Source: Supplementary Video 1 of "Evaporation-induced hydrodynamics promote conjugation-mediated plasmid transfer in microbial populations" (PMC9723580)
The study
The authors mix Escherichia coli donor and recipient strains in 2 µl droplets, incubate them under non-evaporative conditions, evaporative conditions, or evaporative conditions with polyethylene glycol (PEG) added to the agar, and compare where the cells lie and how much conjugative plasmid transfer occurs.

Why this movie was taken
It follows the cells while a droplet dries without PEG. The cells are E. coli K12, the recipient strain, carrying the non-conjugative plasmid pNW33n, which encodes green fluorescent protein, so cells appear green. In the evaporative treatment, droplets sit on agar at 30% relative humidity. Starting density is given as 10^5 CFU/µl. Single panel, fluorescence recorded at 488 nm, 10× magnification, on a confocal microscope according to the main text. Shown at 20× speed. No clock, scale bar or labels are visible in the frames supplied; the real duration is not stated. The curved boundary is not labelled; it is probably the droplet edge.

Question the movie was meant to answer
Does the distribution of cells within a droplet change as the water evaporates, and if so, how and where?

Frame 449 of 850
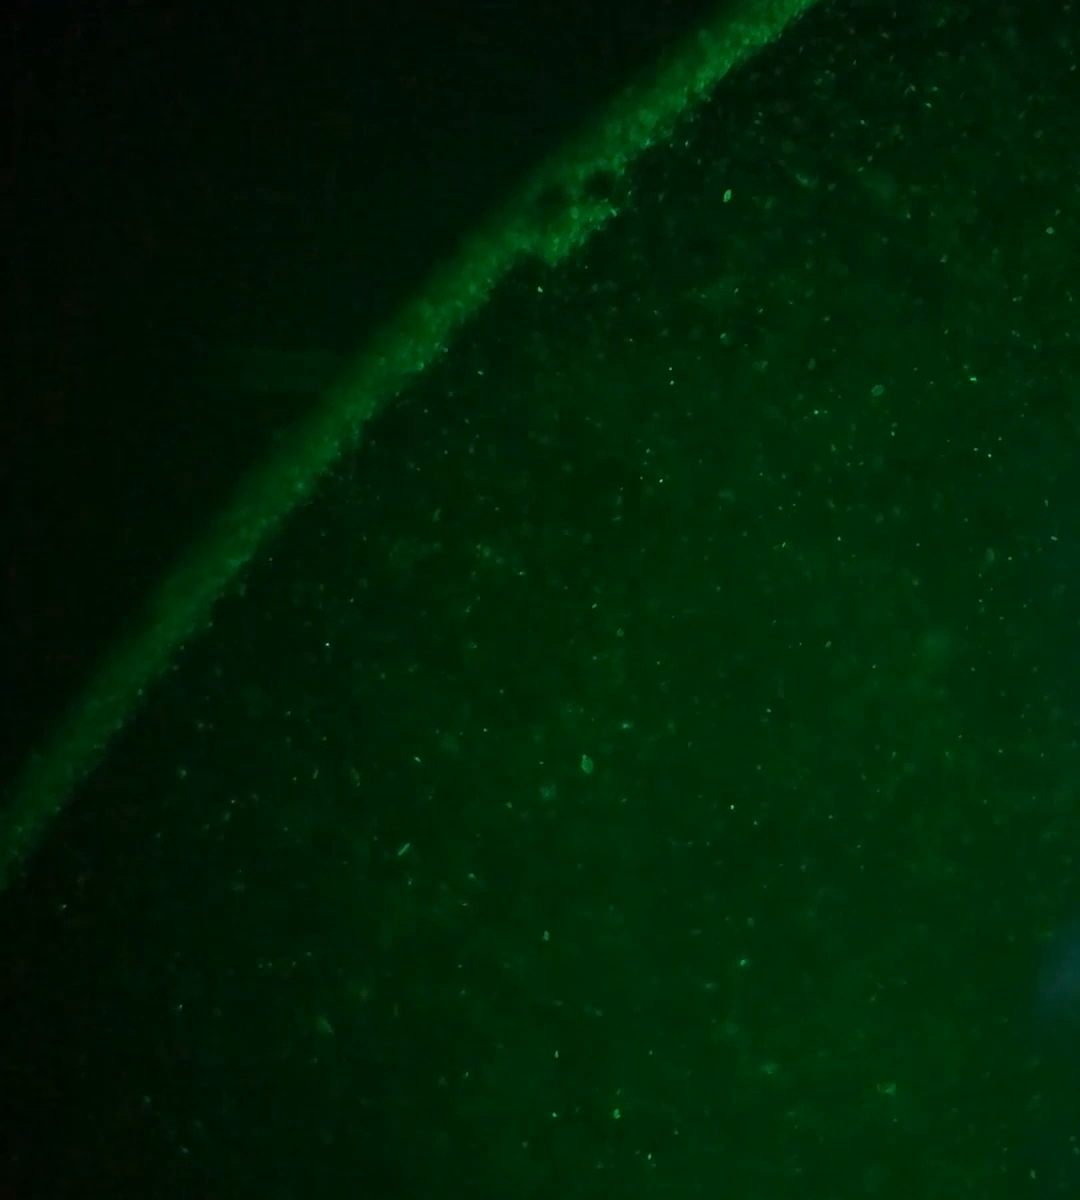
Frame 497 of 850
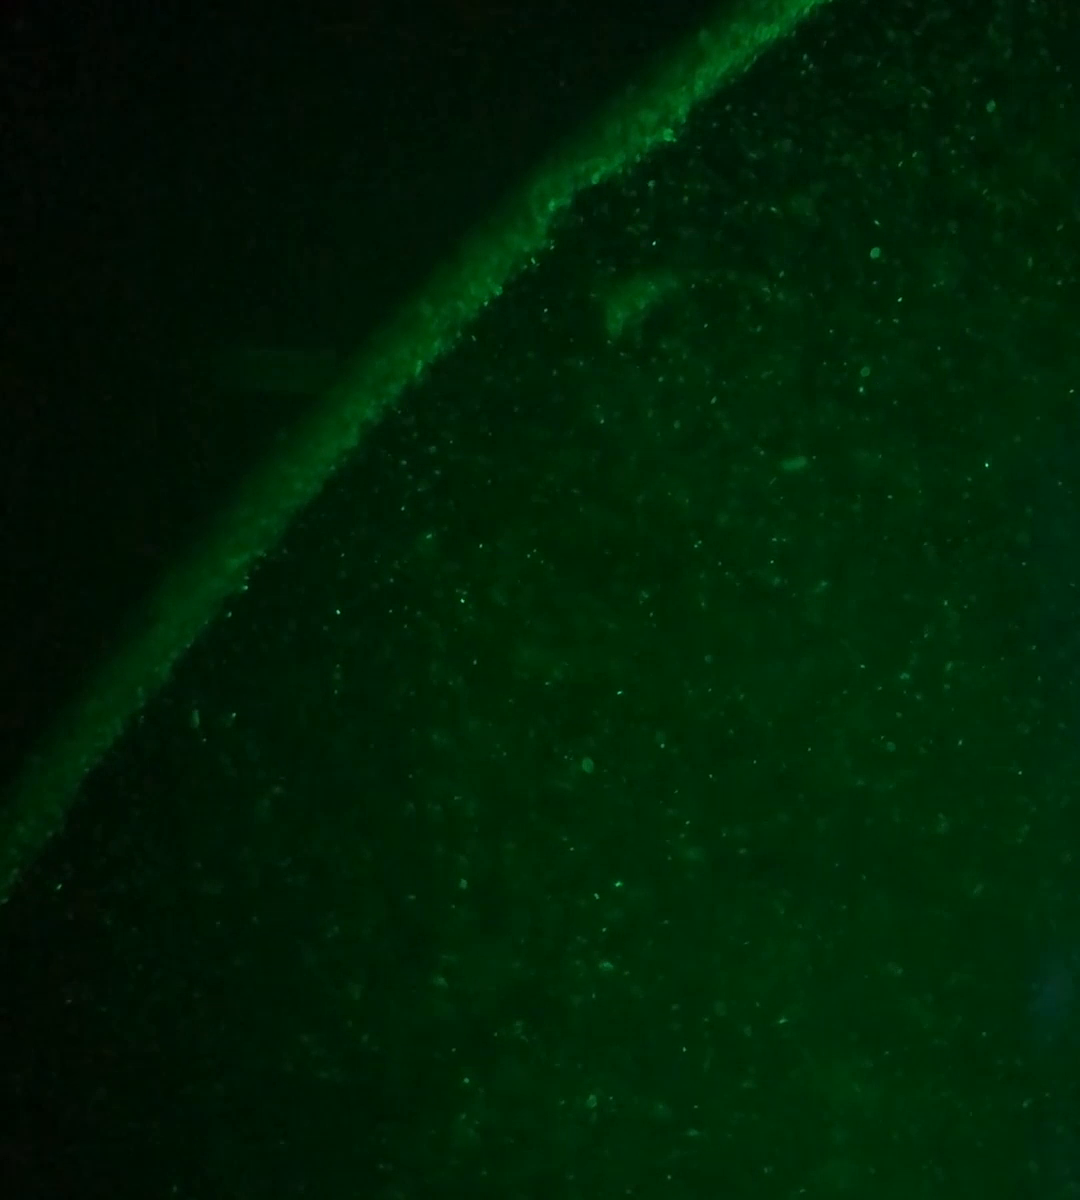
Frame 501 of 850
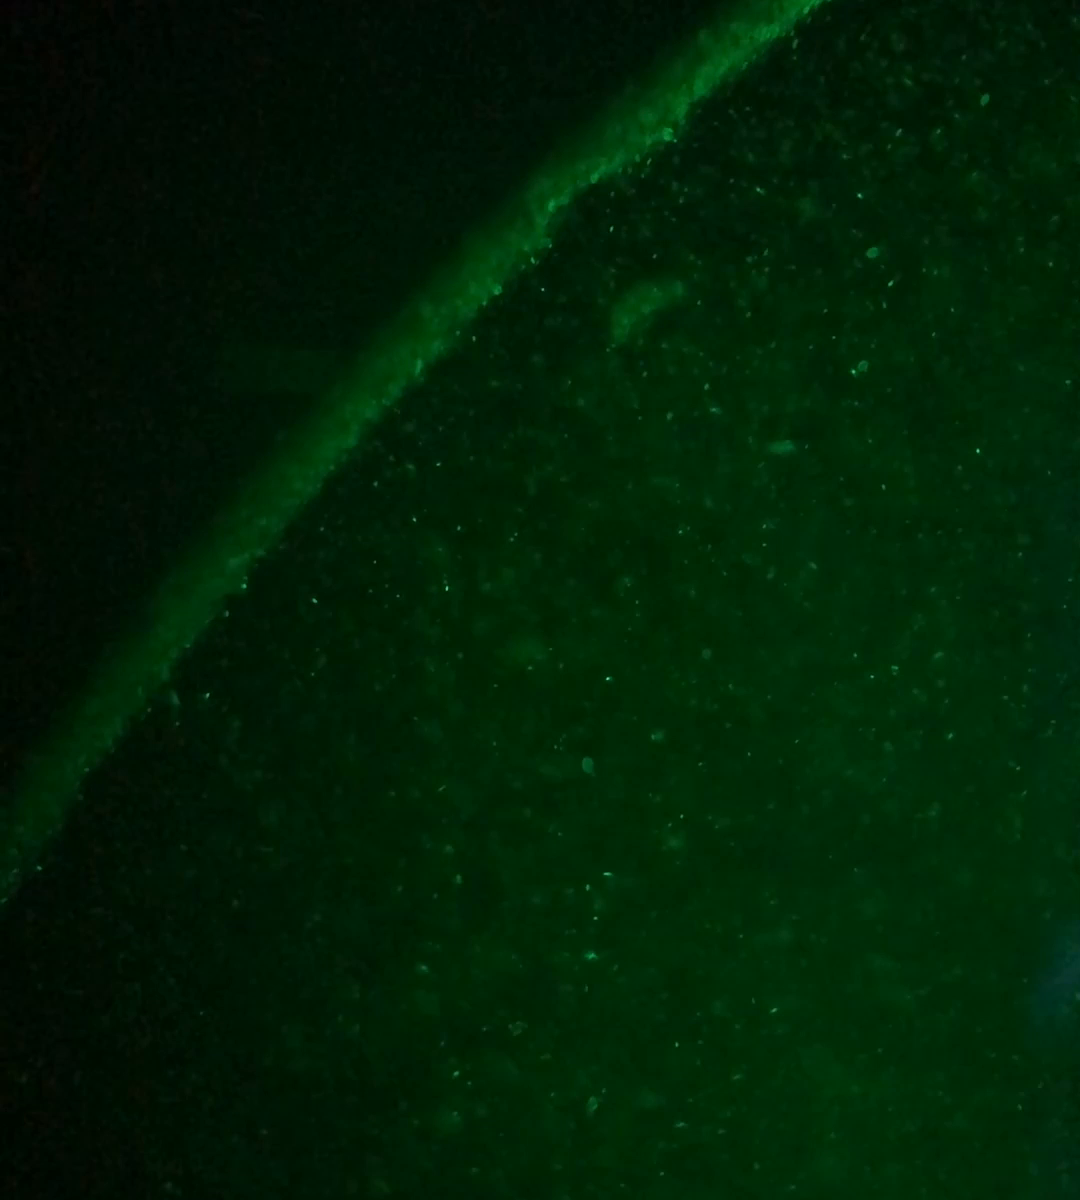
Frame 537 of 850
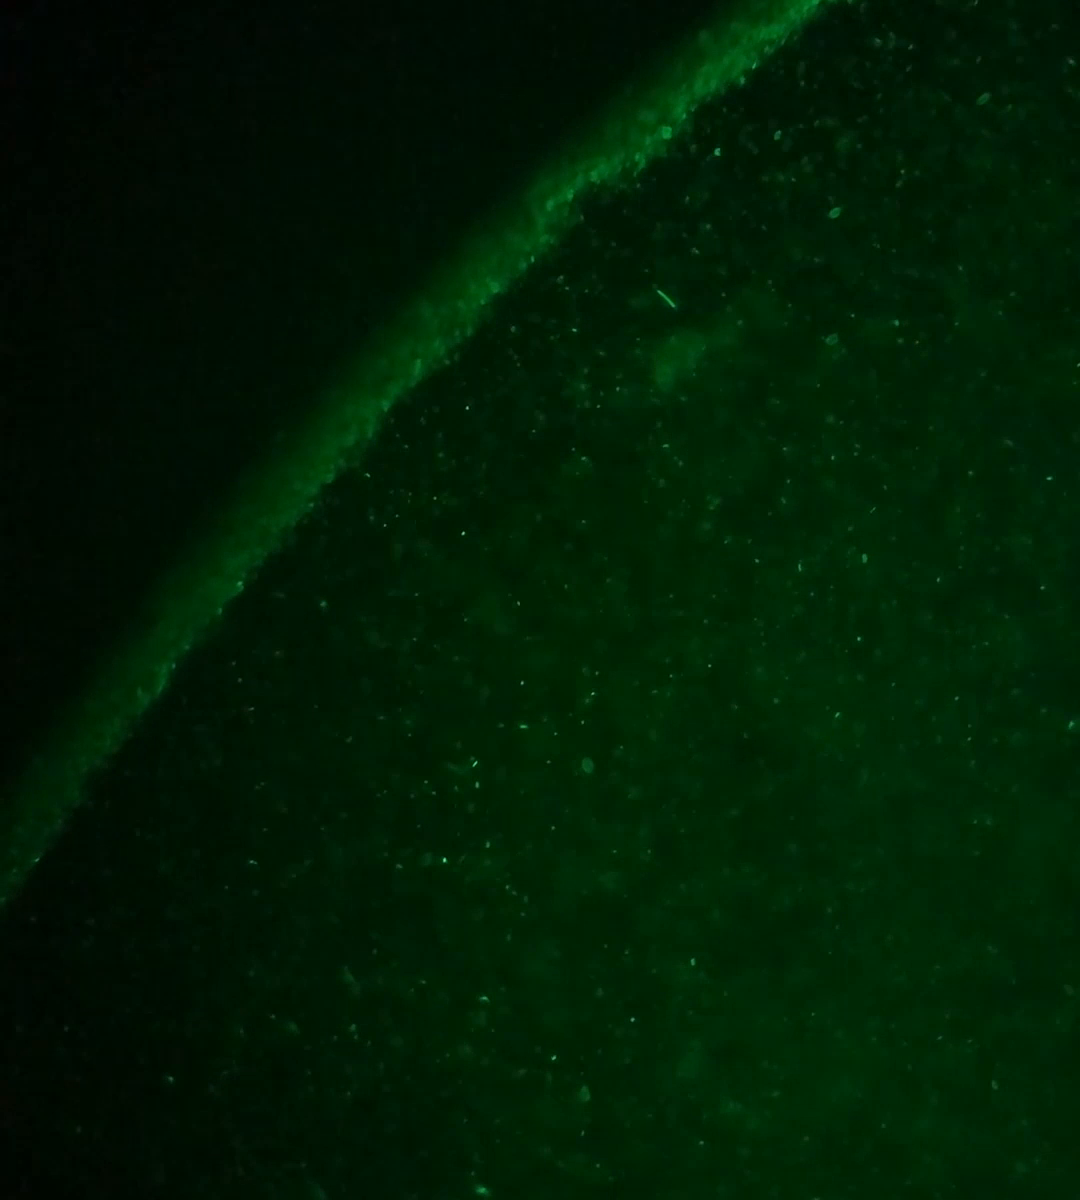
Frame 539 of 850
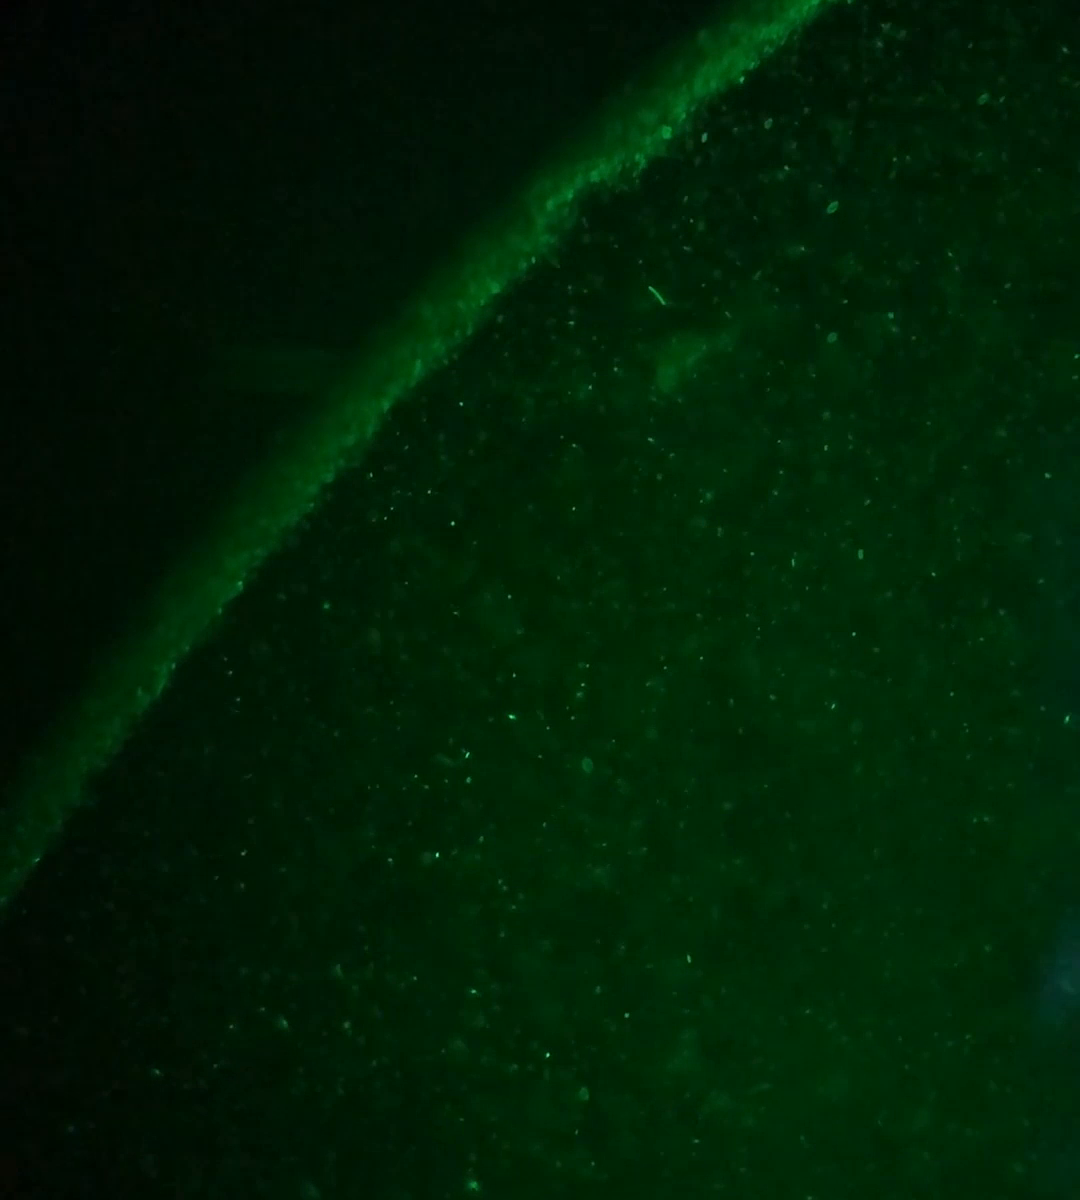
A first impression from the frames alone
A raft of deposited cells breaks off the rim and moves inward against accelerating outward traffic, slowing steadily until it stalls. Seen: gaps open in the bulge (437-449). The packed cells on its inner side separate (461-485) and travel as one body roughly along the inward normal. By eye, the raft's step per frame falls almost continuously from about 461 to a near stall by 752-785, while free cells around it move outward faster and faster. Background: a simple coffee-ring flow delivers cells to the edge and should not return a packed group. Inference: the raft may ride an inward surface flow at the air-liquid interface, driven by a surface-tension gradient, and stall where that flow and the outward drag balance. It may instead be carried by a bubble, or be an interfacial film pulled by the falling surface. If repeatable, rim accumulation is partly reversible and can export pre-assembled, touching groups of cells to the interior, which matters for conjugation.

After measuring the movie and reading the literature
A clump leaves the coffee ring, moving inward
In one drying droplet of bacteria, one packed clump of cells broke off the ring of deposited cells and drifted inward, along with fainter blurred objects, while sharply focused cells nearby streamed outward.

What is missing comes first: this is one clump in one drop, with no replicate, depth measurement or bubble check, and none can be obtained from these files.

A drying drop normally sweeps cells outward and packs them at its pinned edge; the paper offers this movie as that plain case. The exception is real. Voids open behind a bulge of the rim, the inner band tears off at about frames 457-465, and it travels inward as one crescent. Tracked over some 360 pixels, it moved at about 2 pixels per frame, nearly steadily until about 580, then slowed to 0.14 by 751-785. Beside it, free cells streamed outward, from about 3 to 12 pixels per frame. The drop edge did not move.

The raft does not seem to be alone. In strips that exclude it, faint coarse objects also move inward. Against a time-shuffled control this holds in 9 of 11 windows tested, is absent at frame 105 and is back at control level at 657. Distinct inward peaks start near frame 297, before the raft leaves. In the four windows from 521 to 625 all 33 strips lean inward, but the strip count is a weak measure, since 19 of 33 lean inward even in the negative window. The raft blurs as it moves in and sharpens late, then ends as a curled thread.

The best reading, at about 65%, is two layers: outward flow near the agar and inward flow higher up, carrying the raft. Height is inferred from focus, which tracking jitter may partly mimic. The driver is untested. A surface-tension gradient is plausible, more so because the supplement says that imaged cells were resuspended with 1% PEG. A bubble is unlikely, because none travels with the raft. Squeezing by the thinning liquid wedge should speed the raft up. Why it stalls is open; a balance of flows is neither shown nor excluded.

Video 2, with PEG, has no such raft. Inward bands are visible there, but my test exceeds its control in only 10 of 20 windows and gives a distinct inward peak in none. That counts against the test's sensitivity or against a shared flow.

The paper reports returning cells only with PEG and draws this case as outward flow. The nearest paper I opened shows inward surface flow over outward basal flow with PEG or surfactant. What remains new is one packed bacterial clump leaving a formed ring; its effect on plasmid transfer is untested.

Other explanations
(a) Bubble pushes or carries the clump (about 5%): for, two dark voids sit behind the bulge before release; against, they merge into the gap, no dark round body travels on, and raft-free lanes move too. It could have started the tear. (b) Capillary expulsion by the thinning liquid wedge, as sole cause (about 7%): for, inward direction; against, it should speed up as the drop flattens, the raft slows. Could aid release. (c) Cohesive film or fibre pulled by the falling surface (about 10%): for, the curled thread at 847-849; against, the other inward objects. (d) Upper-bulk recirculation not tied to the surface (about 8%): defocus cannot separate it from surface flow. (e) Contact-line recession or stage drift: rejected, the edge is unmoved between frames 1 and 849. (f) Swimming (about 1%): against, one packed body on a near-radial path. Remainder (about 4%) unassigned.

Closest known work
Nearest: PMC5428518 (opened, passages): PEG or SDS drops show inward flow near the air surface over outward flow near the base, with delayed onset for PEG. Same: opposed layers and delayed onset. Differs: polystyrene particles on glass, deliberate additive, no clump leaving a formed ring in the passages read. What is left as new: one cohesive bacterial clump leaving an already formed ring. PMC9682619 (opened, passages): review; surfactant swept to the edge gives a stress toward the apex; contamination is common. PMC6494804 (opened, passages): fluid jets carry nanoparticles from the contact line toward the centre. PMC10444754 (opened, passages): follow-up on evaporation and plasmid spread, Marangoni flow described, no detachment in the passages returned. Abstract openings only: PMC4835725, PMC9536018, PMC12604613.

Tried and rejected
Spot tracking of free cells: too few tracks in most windows, and windows near the raft counted its own cells, so its inward percentages are not used. Circle fits to the rim failed mid-movie; stuck-spot readings were often captured by passing cells. Correlation velocimetry is unreliable near the rim and after 741 and did not detect the inward layer; the slant-stack did. Positive control: the outward branch in the same plots; negative: shuffled null and frame 105. Lane counts proved weak (19/33 in the negative window). The same method gave no distinct inward peak in Video 2, 0 of 20. An oblique streak in medians at 621-691 is probably optical and is ignored. Pixel size and frame interval are not given, so speeds stay in px/frame.

